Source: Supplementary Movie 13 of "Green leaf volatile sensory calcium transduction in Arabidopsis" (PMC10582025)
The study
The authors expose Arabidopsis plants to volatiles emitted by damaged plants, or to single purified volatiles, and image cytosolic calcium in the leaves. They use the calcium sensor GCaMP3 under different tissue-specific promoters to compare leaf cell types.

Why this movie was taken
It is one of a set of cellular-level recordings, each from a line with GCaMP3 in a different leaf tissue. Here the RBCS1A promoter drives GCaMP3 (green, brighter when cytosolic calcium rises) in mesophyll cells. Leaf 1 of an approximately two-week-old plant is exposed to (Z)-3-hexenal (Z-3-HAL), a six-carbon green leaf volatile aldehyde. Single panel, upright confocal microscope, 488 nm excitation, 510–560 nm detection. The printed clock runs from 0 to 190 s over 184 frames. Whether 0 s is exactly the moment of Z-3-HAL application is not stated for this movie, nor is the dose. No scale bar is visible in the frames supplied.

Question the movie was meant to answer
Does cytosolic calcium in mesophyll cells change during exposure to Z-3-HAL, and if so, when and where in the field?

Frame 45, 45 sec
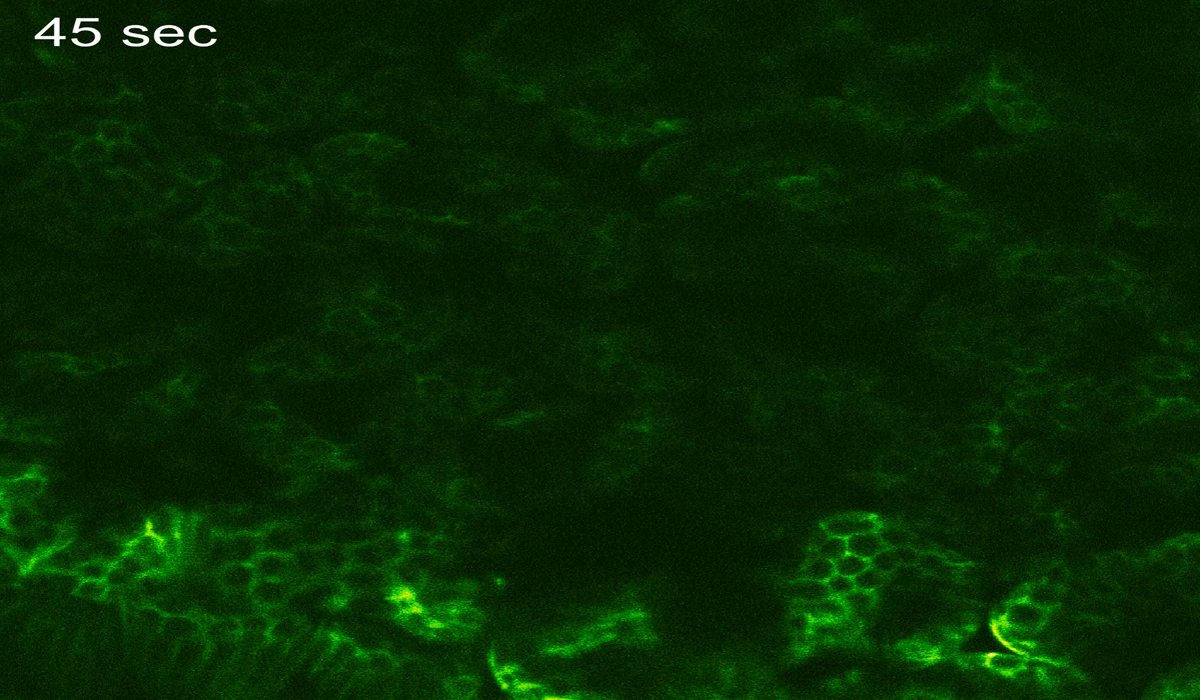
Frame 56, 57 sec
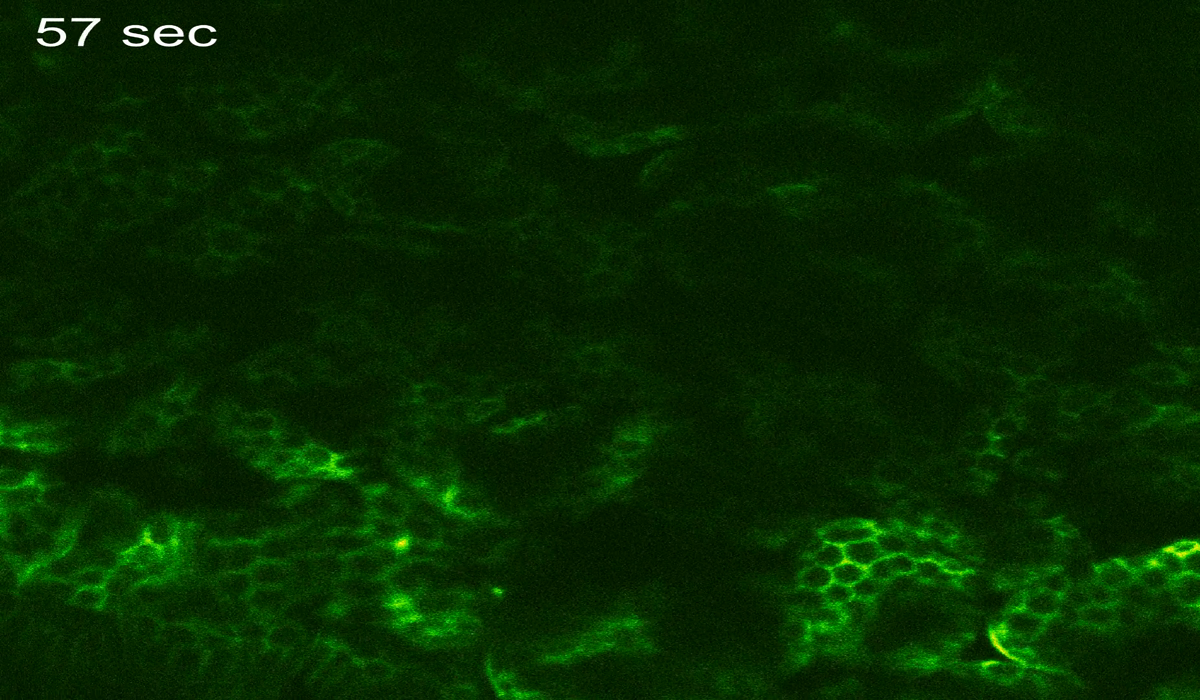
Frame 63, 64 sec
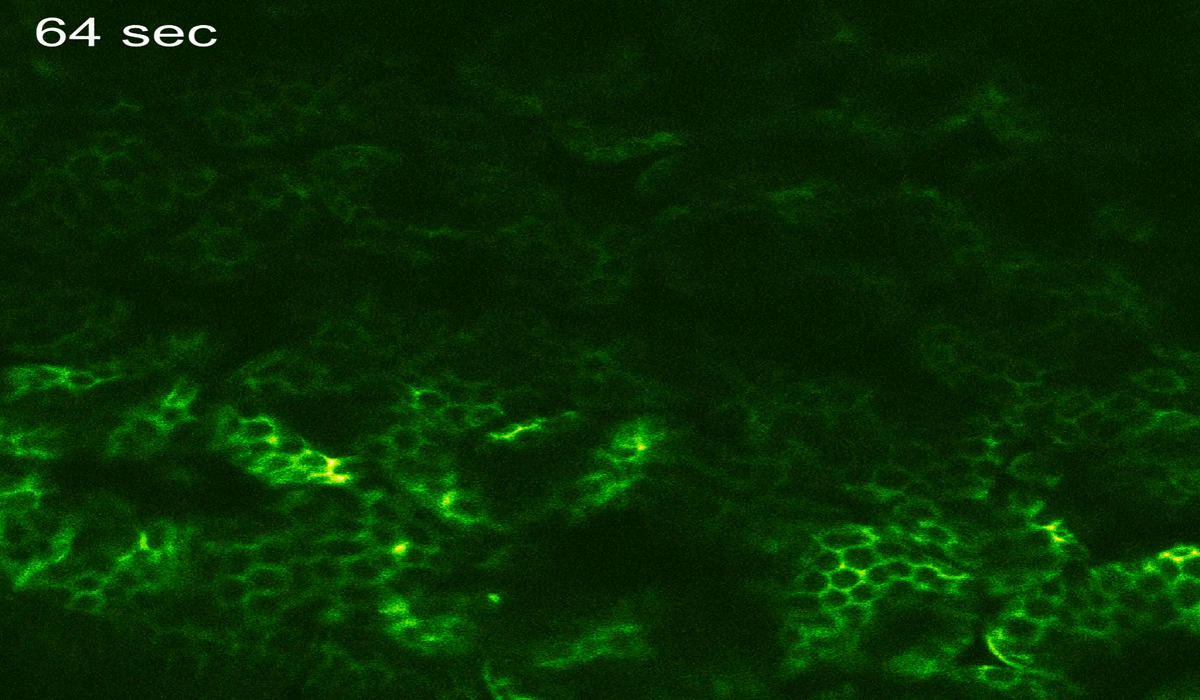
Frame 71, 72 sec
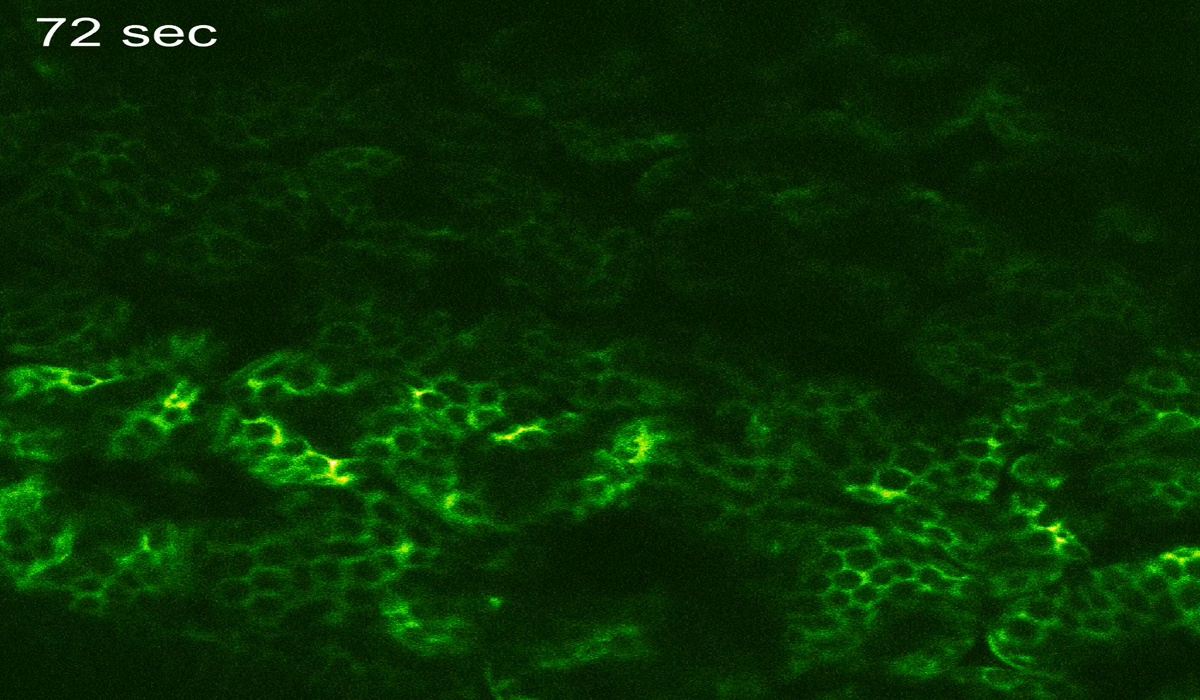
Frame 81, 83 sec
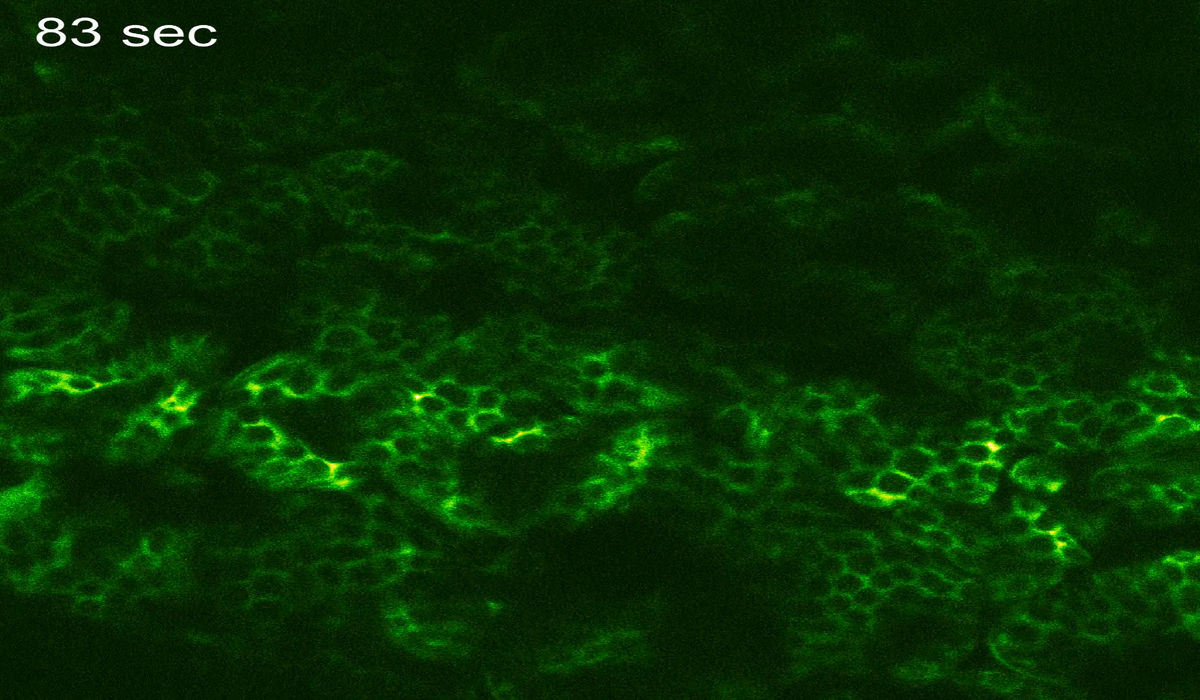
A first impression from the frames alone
Mesophyll calcium advances as a slow, one-way, patchy front that seems to slow after entering the field. Frames show: GCaMP3 rises along the lower margin from about 28-31 s and reaches about a third of the way up by 45-48 s. It needs until about 83 s to form a mid-field band, about 130 s to reach most of the upper tissue and about 150 s for the far corner. By eye the first third is crossed faster than the rest. Established knowledge: free gas diffusion over a confocal field takes well under a second, so open-air vapour spread alone should be near-simultaneous. Inference: the front is set by reactive uptake or a threshold dose along the air spaces, by a cell-to-cell relay, or by an odour front outside the leaf. Slowing would fit absorption-limited spread; a regenerative relay should hold its speed.

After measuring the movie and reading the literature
Leaf calcium front, then a late second rise
In one leaf exposed to a cut-grass odour, calcium rose in the inner green cells as an ordered front of roughly 3 micrometres per second that showed no measurable slowing; it weakened about halfway across the view, and a later, quicker rise filled the far half and partly re-lit the first cells, while a comparable movie of another leaf showed no such slow front.

First, what is missing. The tests that would name a cause - solvent alone, a moved source, a relay mutant, a depth stack - do not exist for this recording. The one close test of generality came out against it: the 35S confocal movie has no comparable front (plane R2 0.06 against 0.91 here by the same measure; an imposed 90 s gradient would give 0.81) and re-rising tissue in only 4 of 300 tiles. Everything below concerns one leaf.

What is seen. Calcium begins to rise at the lower edge near 28-30 s and climbs in order. Half-rise time follows distance with rho 0.94 in 317 of 336 tiles, and in 21 of 24 columns taken singly. With the 50 um bar of Fig. 7e the speed is about 3 um/s. Repeated frames, saturation, drift and focus do not explain it.

The claimed slowing is not there. The isolated first stage runs at 3.3 um/s and its curvature includes zero. The lowest 60 um look quicker, and a diffusion origin outside the field would look straight, so slow spread by diffusion is not excluded. What changes is strength: first-stage dF/F falls from about 1 to 0.1 toward the top.

A late rise then fills the upper tissue, 103 of 114 tiles, while 49 of 96 lower tiles fall and rise again but only 5 of 96 middle tiles do. The same cell textures are in view before and after. I first took this as synchronous; that holds only when regions are pooled. In the upper tissue alone it moves toward the upper right at about 9.8 um/s (R2 0.47), so it may be the front speeding up.

Cause is untested. I favour odour entering through stomata or an edge and being taken up along air spaces. Guard cells in another leaf, 8 of 8, rise within about 13 s, which argues against a slow outside plume, and the paper's stomatal mutants fit entry by pores. A relay is possible because speed is steady, and a tilted leaf is possible because depth is unknown.

The paper prints the front as stills (Fig. 7e), measures 0.24-0.30 mm/s across the leaf, and plots two-stage leaf averages at middle doses (Fig. 5a), but does not analyse the cellular front. Slow local calcium waves at 7.5-11.8 um/s are known after wounding or touch. This is a new case of a known kind, seen once.

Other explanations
1) Cell-to-cell relay (Ca/ROS or apoplastic messenger), 0.22. For: steady speed, same order as Bellandi local waves, 7.5-11.8 um/s; upper late rise is ordered. Against: first-stage amplitude fades; no systemic spread, ROI2 flat in n=6 (Fig. 5), though that concerns other leaves. Not excluded.
2) Tilted or curved leaf, the optical section meeting different depths or tissue across the field, 0.17. For: leaf curvature in Movie 15, ~10 um drift, different-looking lower strip. Against: similar honeycomb texture, stable in place. Untested without a z-stack.
3) Outside odour plume creeping over the leaf, 0.13. For: leaf-scale order from the source side. Against: guard cells within ~13 s; Movie 15 without a plane. Plume speed in this recording is unknown.
4) Focus, drift or display artefact making the whole sequence, 0.03. Against: texture and registration tests, opposite-sign changes at one time.

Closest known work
Nearest: PMC10582025 (source, opened): the same movie as stills, leaf-scale spread, stomatal entry, two-stage dose curves; left as new is the cell-scale front speed, lack of measurable slowing, its fading, and the re-rise of early cells in one leaf. PMC9586480 Bellandi 2022 (opened): wound and touch local calcium waves, initial 7.5-11.8 um/s, slowing, apoplastic amino-acid diffusion and GLR3.3; different trigger, and slowing is measured there. PMC13323021 (opened): volatiles without GLVs, midvein calcium rise at 118 um/min (~2 um/s), GLR3.3/3.6 dependent; vein-based. PMC9528081 (abstract only): review, entry by stomata and cuticle.

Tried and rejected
Slowing or square-root spread: not supported, but a virtual origin outside the field is not excluded. 'Late rise is synchronous everywhere': narrowed, because upper tiles alone are ordered. Late rise as focus change: not supported. Repeat in Movie 15: failed, for both the front and the re-rise, with a spike-in showing the measure would have detected a 90 s vertical gradient. Strip-wise lower/upper speeds were inconsistent, 1.7 to over 70 um/s in the upper half. A 10-px map was too noisy to locate stomatal origins or single-cell steps. Guard-cell order: rho 0.83 with height (p 0.01, axis chosen after viewing), plane p 0.06, so only suggestive.

